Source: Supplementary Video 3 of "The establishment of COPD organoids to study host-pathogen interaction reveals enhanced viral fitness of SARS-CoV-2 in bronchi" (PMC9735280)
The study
The authors grow nasopharyngeal and bronchial organoids from human airway epithelial cells of non-diseased donors and patients with chronic obstructive pulmonary disease, compare them, and use them for viral and bacterial infection experiments.

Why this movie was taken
Organoids in Matrigel are 'basal-out', with the ciliated apical surface facing an inner lumen. To let microbes reach that surface directly, the authors removed the Matrigel with EDTA and kept the organoids in suspension in ultra-low attachment plates for about 3 days, to obtain 'apical-out' polarity. The movie shows a living bronchial organoid prepared this way. It appears to be plain transmitted light on a Nikon inverted microscope, with no fluorescent marker; any colour is not a label. Single panel, no clock or scale bar visible. Donor status (non-diseased or COPD), infection status, magnification, frame interval and real duration are not stated. Many frames in the file are repeats (about 164 distinct of 1161).

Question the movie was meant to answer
How does a living apical-out bronchial organoid look and behave in suspension over time?

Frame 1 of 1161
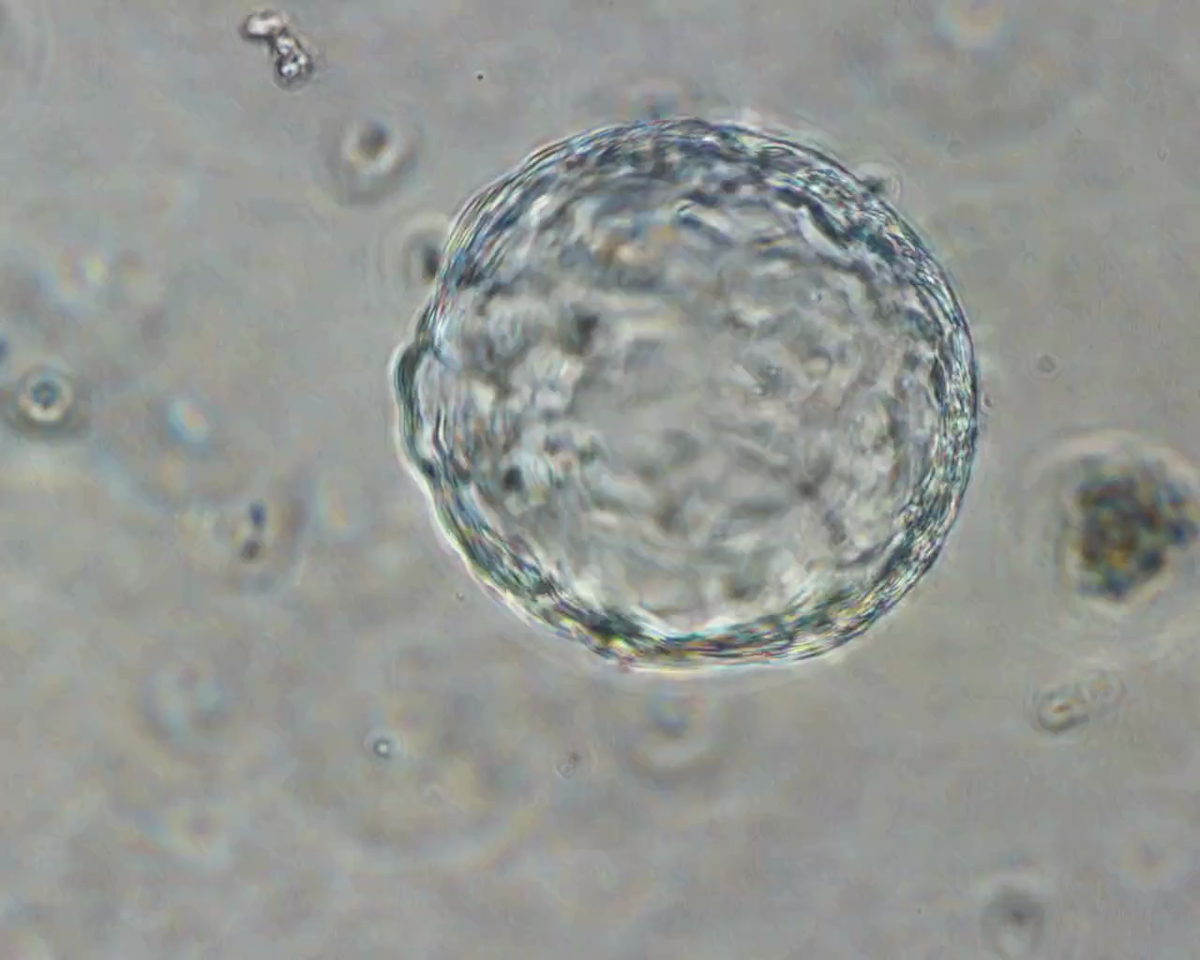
The bronchial epithelium has kept itself sealed as a hollow ball in suspension: a continuous, refractile cell wall encloses a paler interior, where the out-of-focus texture is probably the upper and lower walls, perhaps with mucus or shed cells. In the airway, basal cells anchor to matrix and replenish the ciliated and secretory cells above them; secretory cells supply mucus, and multiciliated cells propel it with dynein-driven, ATP-powered beating. Tight junctions separate the two faces, and ion transport draws water across them, which can inflate a closed lumen.

In Matrigel, integrins binding laminin tell cells which side is basal, so cilia face inward. Removing that cue is known in other epithelia to let cells move apical proteins to the outer surface, or whole sheets to evert. The movie asks whether this organoid now behaves as apical-out; beating cilia on the outside should stir the medium, move nearby particles or even spin the organoid.

This still cannot settle polarity. The outer contour is mostly smooth, no individual cilia are resolved, and the open interior would also fit an organoid that remains basal-out. One side bulges slightly, possibly a few protruding cells or local remodelling. A smaller, compact cell cluster and scattered cells or fragments lie nearby, useful potential tracers of flow.

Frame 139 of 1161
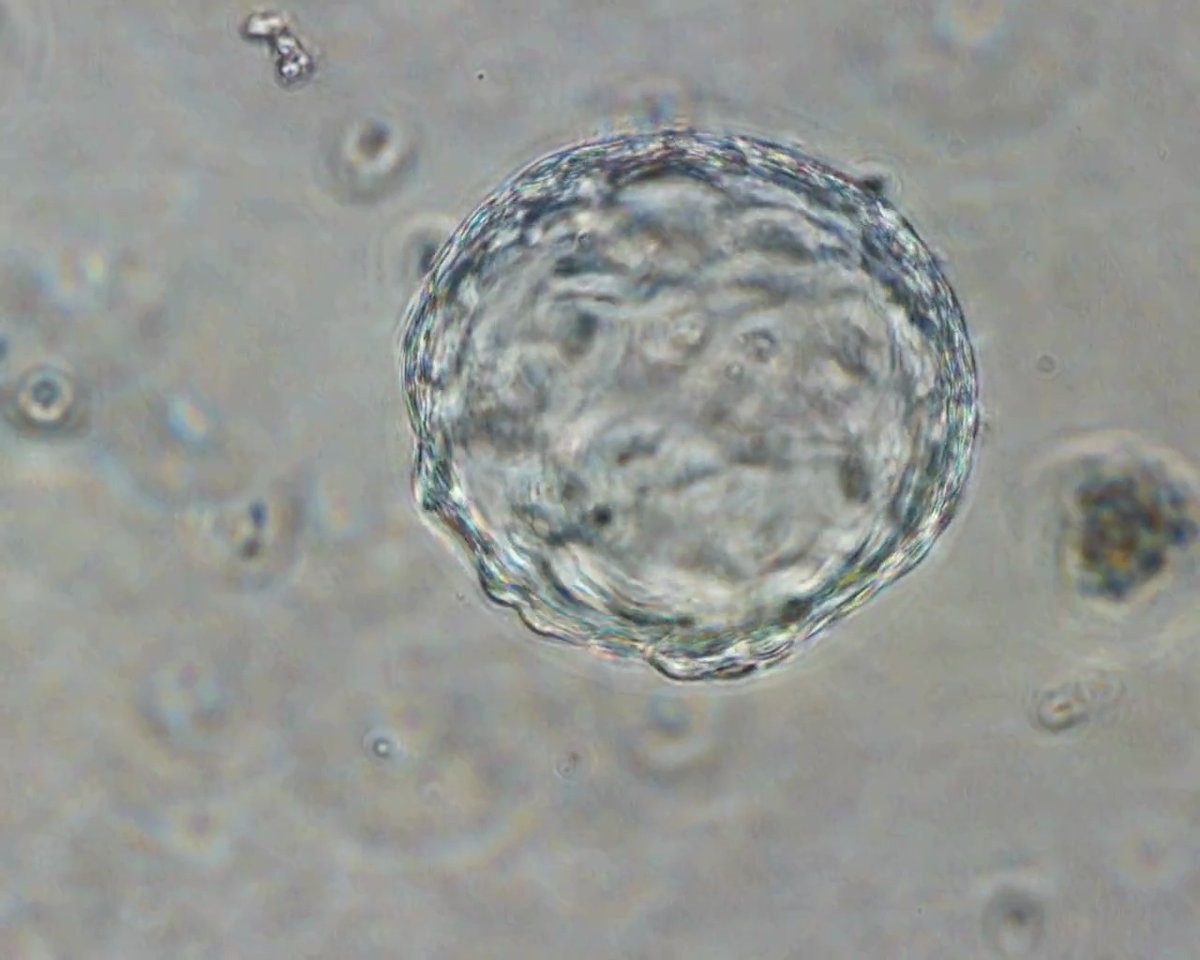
The organoid is turning as a body, the first sign of propulsion acting on its outer face. The bulge on its flank travels about 20 degrees along the contour, and a dark spot in the lower wall or lumen moves the same way. Further bumps appear along the lower edge and shift with it, so the rotation axis is probably tilted, bringing new wall into focus. The epithelium stays closed and keeps its size. My earlier idea that the bulge was local remodelling now looks less likely: it is mostly a feature being carried round.

Nearby cells and the compact cluster stay put, which argues against bulk medium flow. Coordinated beating by outward-facing multiciliated cells would supply a net torque; cilia beating only inside a sealed lumen could not sustain rotation. Apical-out polarity, at least in patches, is therefore favoured, though no cilia are resolved. Collective crawling over the substrate remains an alternative, since the real speed is unknown.

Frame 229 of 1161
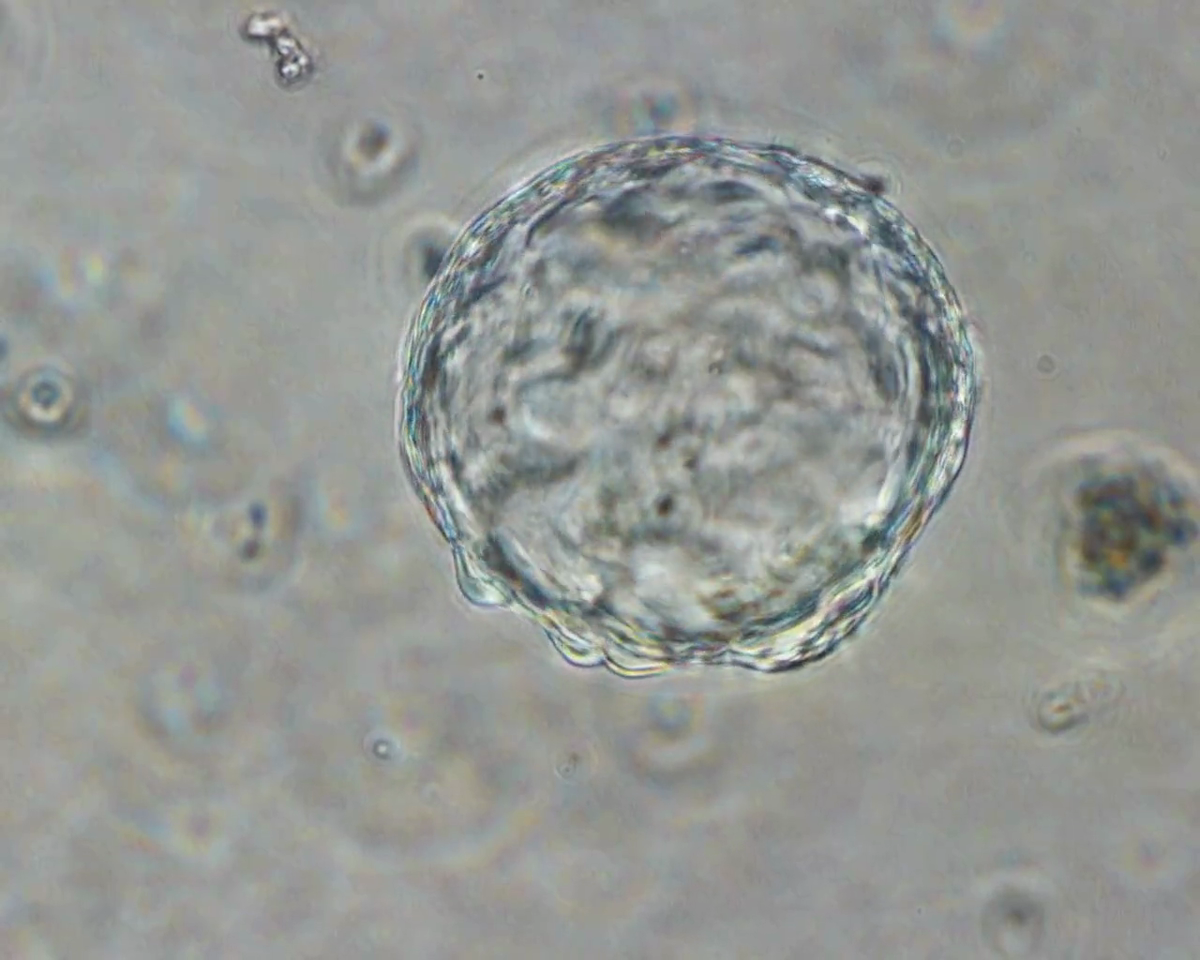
The epithelium keeps rotating in the same direction as one mechanically coupled shell. The flank bulge advances roughly another 20 degrees, and the lower bumps and the dark inclusion travel through similar angles, so cells and inclusion are carried together rather than streaming past one another. A persistent direction suggests a steady torque, as expected if outward cilia share a bias in beat orientation. Some textures deeper in the ball barely move and instead change shape, which fits a tilted axis bringing wall at different depths into focus.

The bumps now stand out as clear, rounded domes, about cell-sized. They could be cells loosely held at the surface, membrane blebs, or wall turning into profile; nothing seen here identifies them as ciliated cells.

Small bodies beside the upper wall stay put as the epithelium slides past, so they are not attached to it. They may be stuck to the plate or lie at another depth, making them weak tests of ciliary flow. Without resolved cilia or real time, crawling remains possible.

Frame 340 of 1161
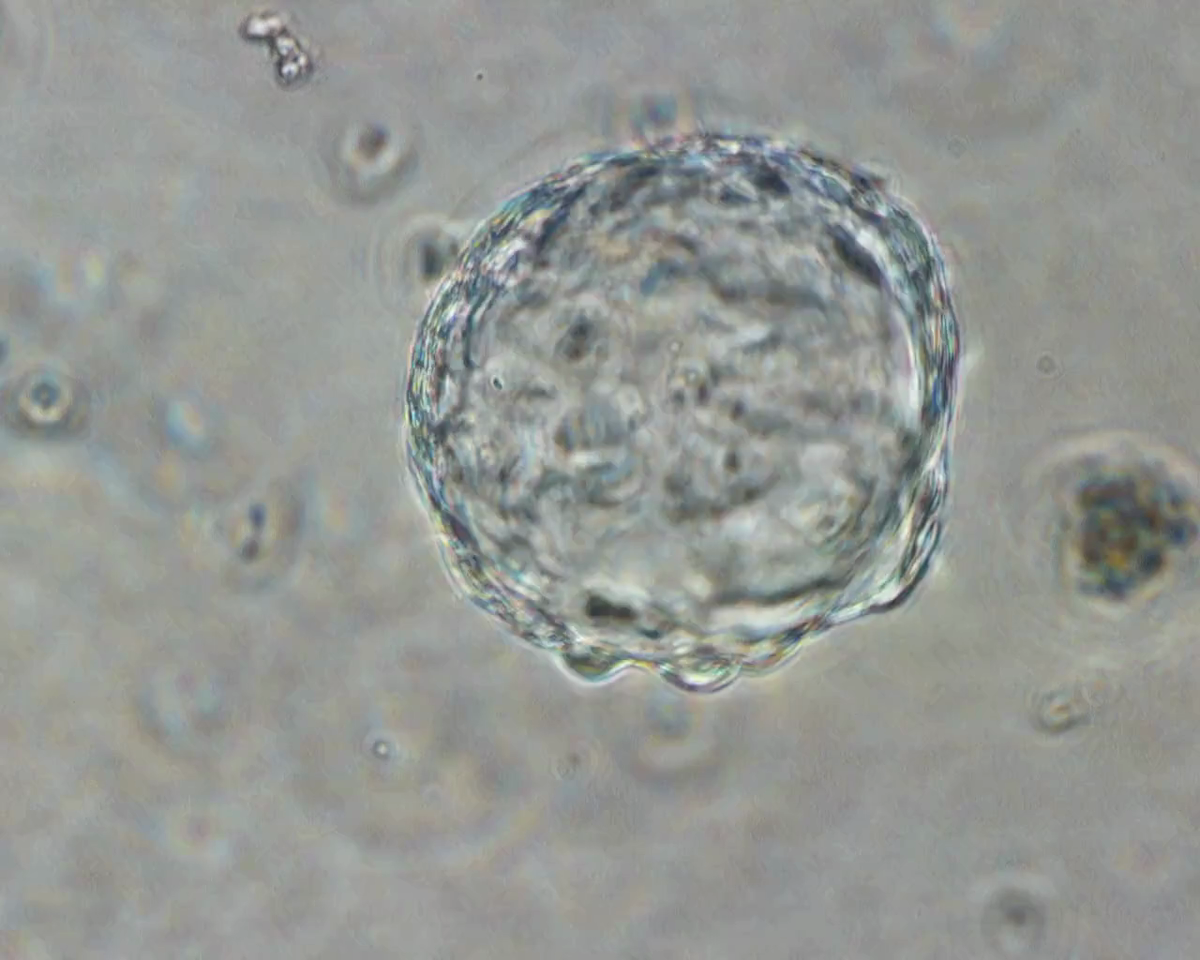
The organoid continues to turn in the same direction, by roughly another 25 degrees and at a similar pace per frame, so whatever drives it has not stalled or reversed. The flank bulge, lower domes and a lobe farther round the wall advance together. A dark body against the inner wall travels with them, probably shed material or a cell cluster attached to the epithelium.

The domes persist in order, making transient blebbing less likely, though the unknown time scale prevents ruling it out. As the wall turns, the contour becomes narrower and more scalloped; an uneven, folded shell presenting a new profile explains this more simply than active contraction.

The deeper inclusion follows a tilted path, whereas a dark, ring-like texture in the interior barely moves. It may lie near the rotation pole, or be separate material above or below the epithelium. Most neighbouring bodies remain fixed. Outward ciliary beating remains plausible, but unresolved cilia mean apical-out polarity is still inferred.

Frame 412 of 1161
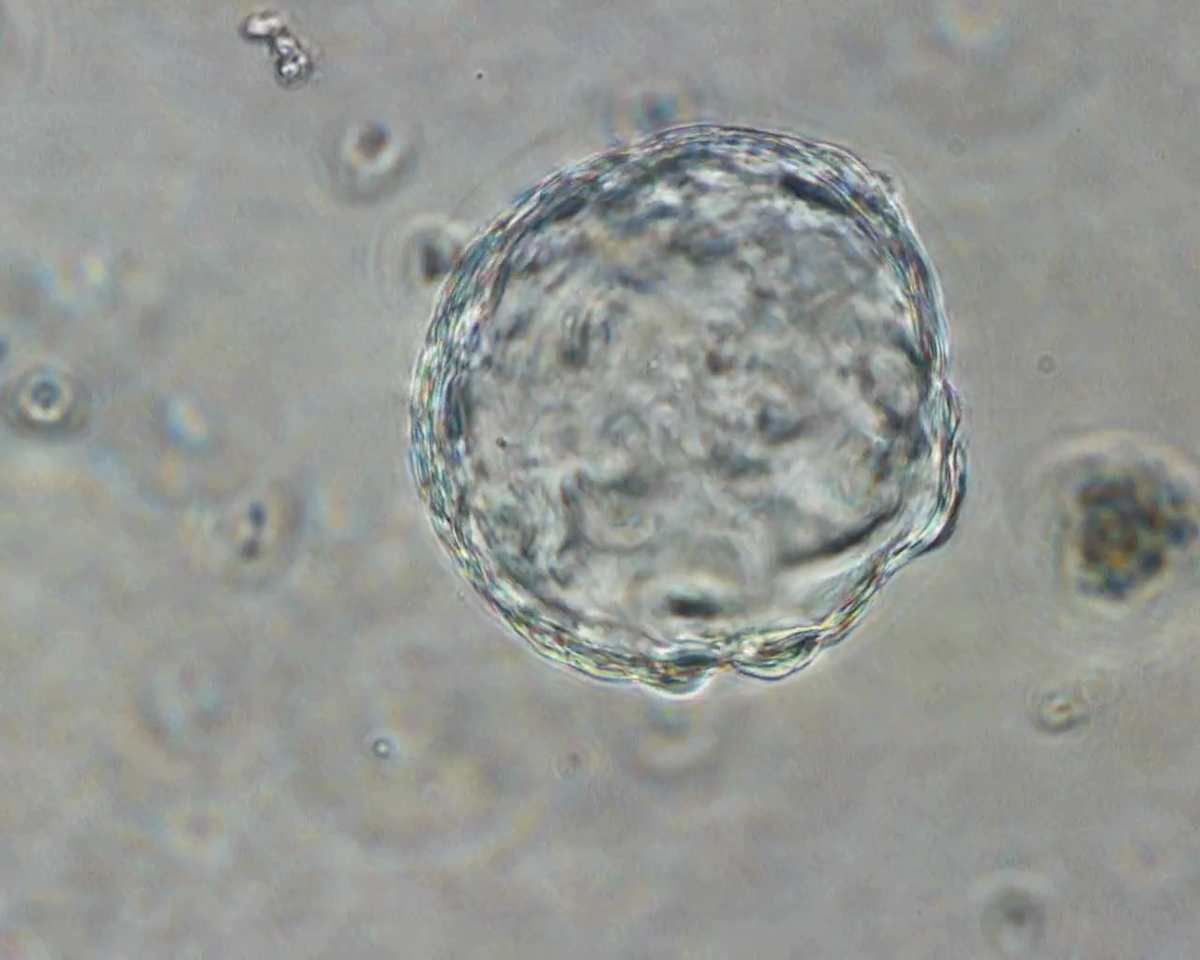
The epithelium keeps spinning almost in place, turning another 17 to 20 degrees in the same direction at a steady pace, with no pause or reversal. The lower domes, the flank lobe and the dark body under the upper wall sweep similar angles, and a small particle over the opposite side moves with them, so the cells still turn as one shell. Sustained spin with hardly any drift is what a balanced ring of outward-beating cilia would produce; rolling along the plate should displace the organoid, although crawling around a fixed contact remains possible.

The domes now sit flatter against the wall while the notch beside the lobe sharpens. Because this accompanies the turn, they are probably rotating out of profile rather than being reabsorbed.

One dark interior spot stays fixed like the neighbouring bodies, so it probably lies outside the rotating epithelium, seen through it, and is not lumen content. Cilia remain unresolved, so apical-out polarity is still inferred from motion.

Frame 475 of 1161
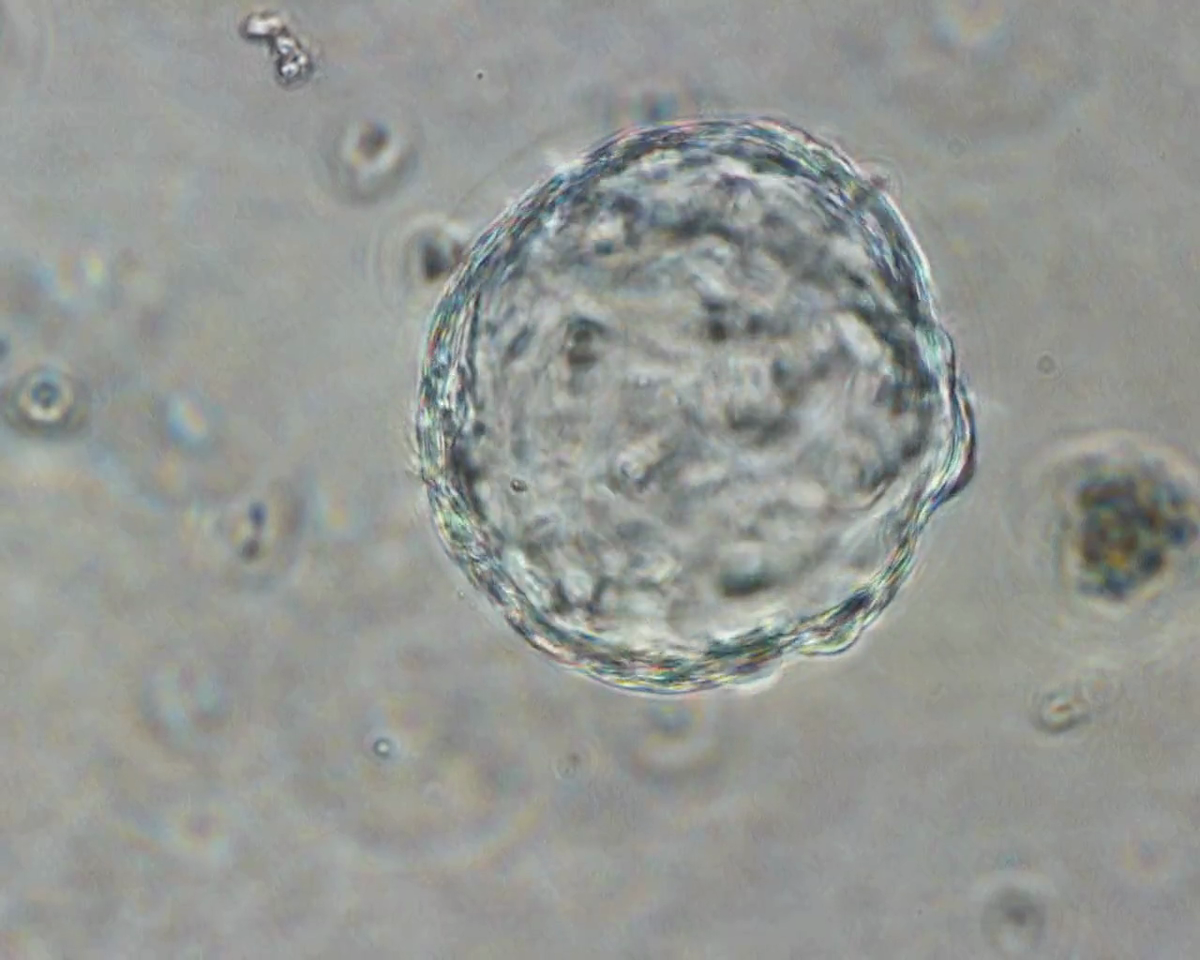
The epithelium keeps turning as one shell, another 13 to 17 degrees in the same direction and at about the same pace per frame. It has now covered a little over a quarter turn in total, so the torque is sustained. The lower notch and domes, the dark inclusion and the small particle over the opposite side sweep similar angles while the centre barely drifts.

The lower dome flattens further, and the dark crease beneath the flank lobe and the dark body under the upper wall fade as they travel. A tilted axis carrying parts of the wall out of focus or profile explains this better than cells relaxing or lumen content dissolving.

Faint, fine fringes now show at a few places on the outer contour, one of them moving along with the upper wall. They could be ciliary tufts, but also mucus strands or protruding cells, since no beating can be followed. The fixed interior spot and nearby bodies still stay put, so no ciliary flow is seen and apical-out polarity remains an inference.

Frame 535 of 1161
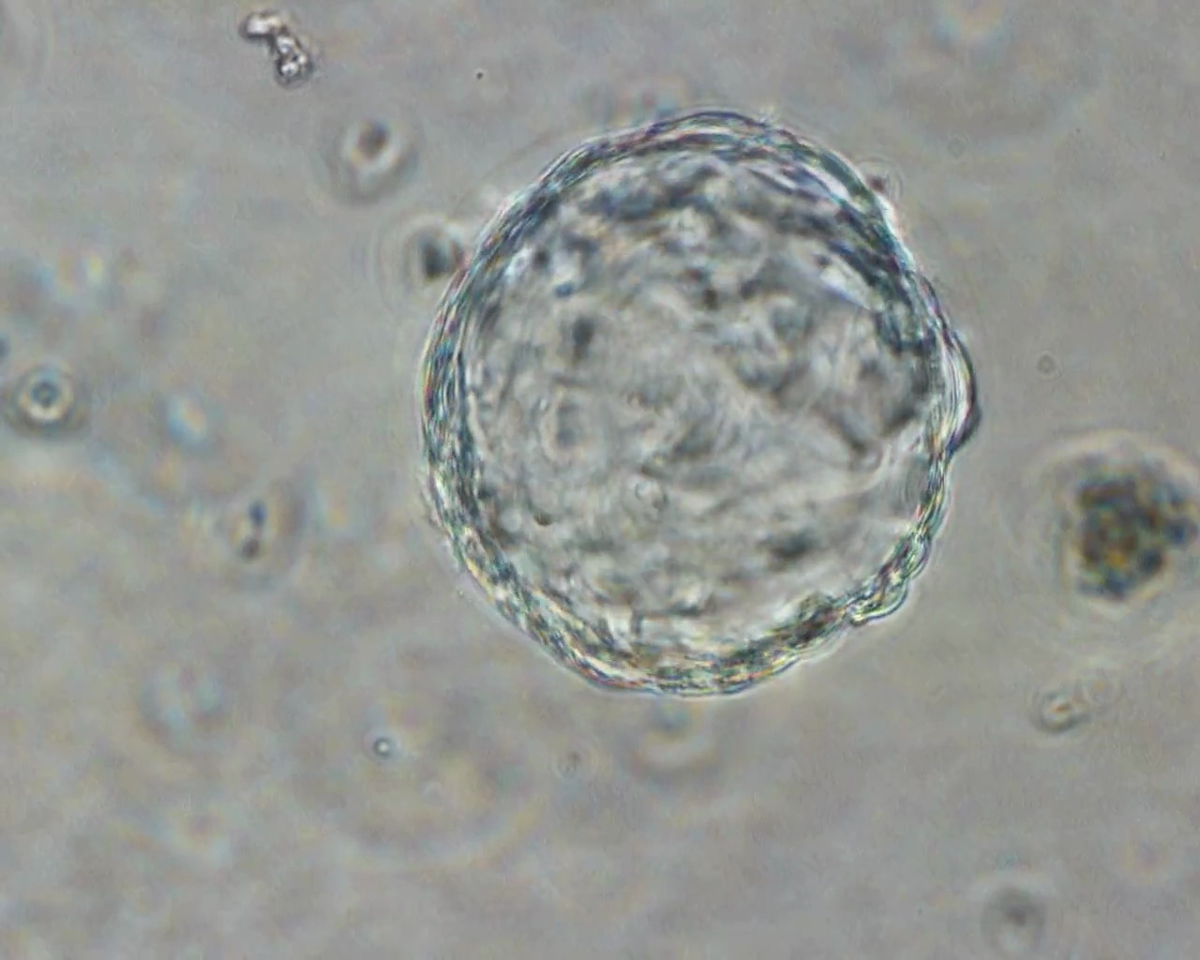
The epithelium is still being driven as one shell, turning roughly another 12 to 14 degrees the same way with its centre almost in place. The lower domes, flank lobe, dark inclusion and small particle over the opposite side all advance, so cell-cell junctions are still transmitting the torque.

The leading lower dome stands out as a rounded fold again while its neighbour flattens, which supports wall turning in and out of profile over blebbing. A crease appearing near the flank is probably folded wall coming into focus.

Two kinds of fringe ride round with the wall. The bright flare over the upper wall keeps its form, so it is more likely mucus or a protruding cell. Short bristles on the opposite wall change pose from one distinct image to the next, faster than the cells beneath them change, which fits a ciliary tuft beating too fast for this sampling; loose strands waving in the medium would also fit.

The compact cluster nearby keeps its outline and texture. If its cells are alive, that hints at little elapsed time, favouring ciliary propulsion over collective crawling, which in other epithelial spheres takes many minutes to hours per turn. A beat cycle still cannot be followed.

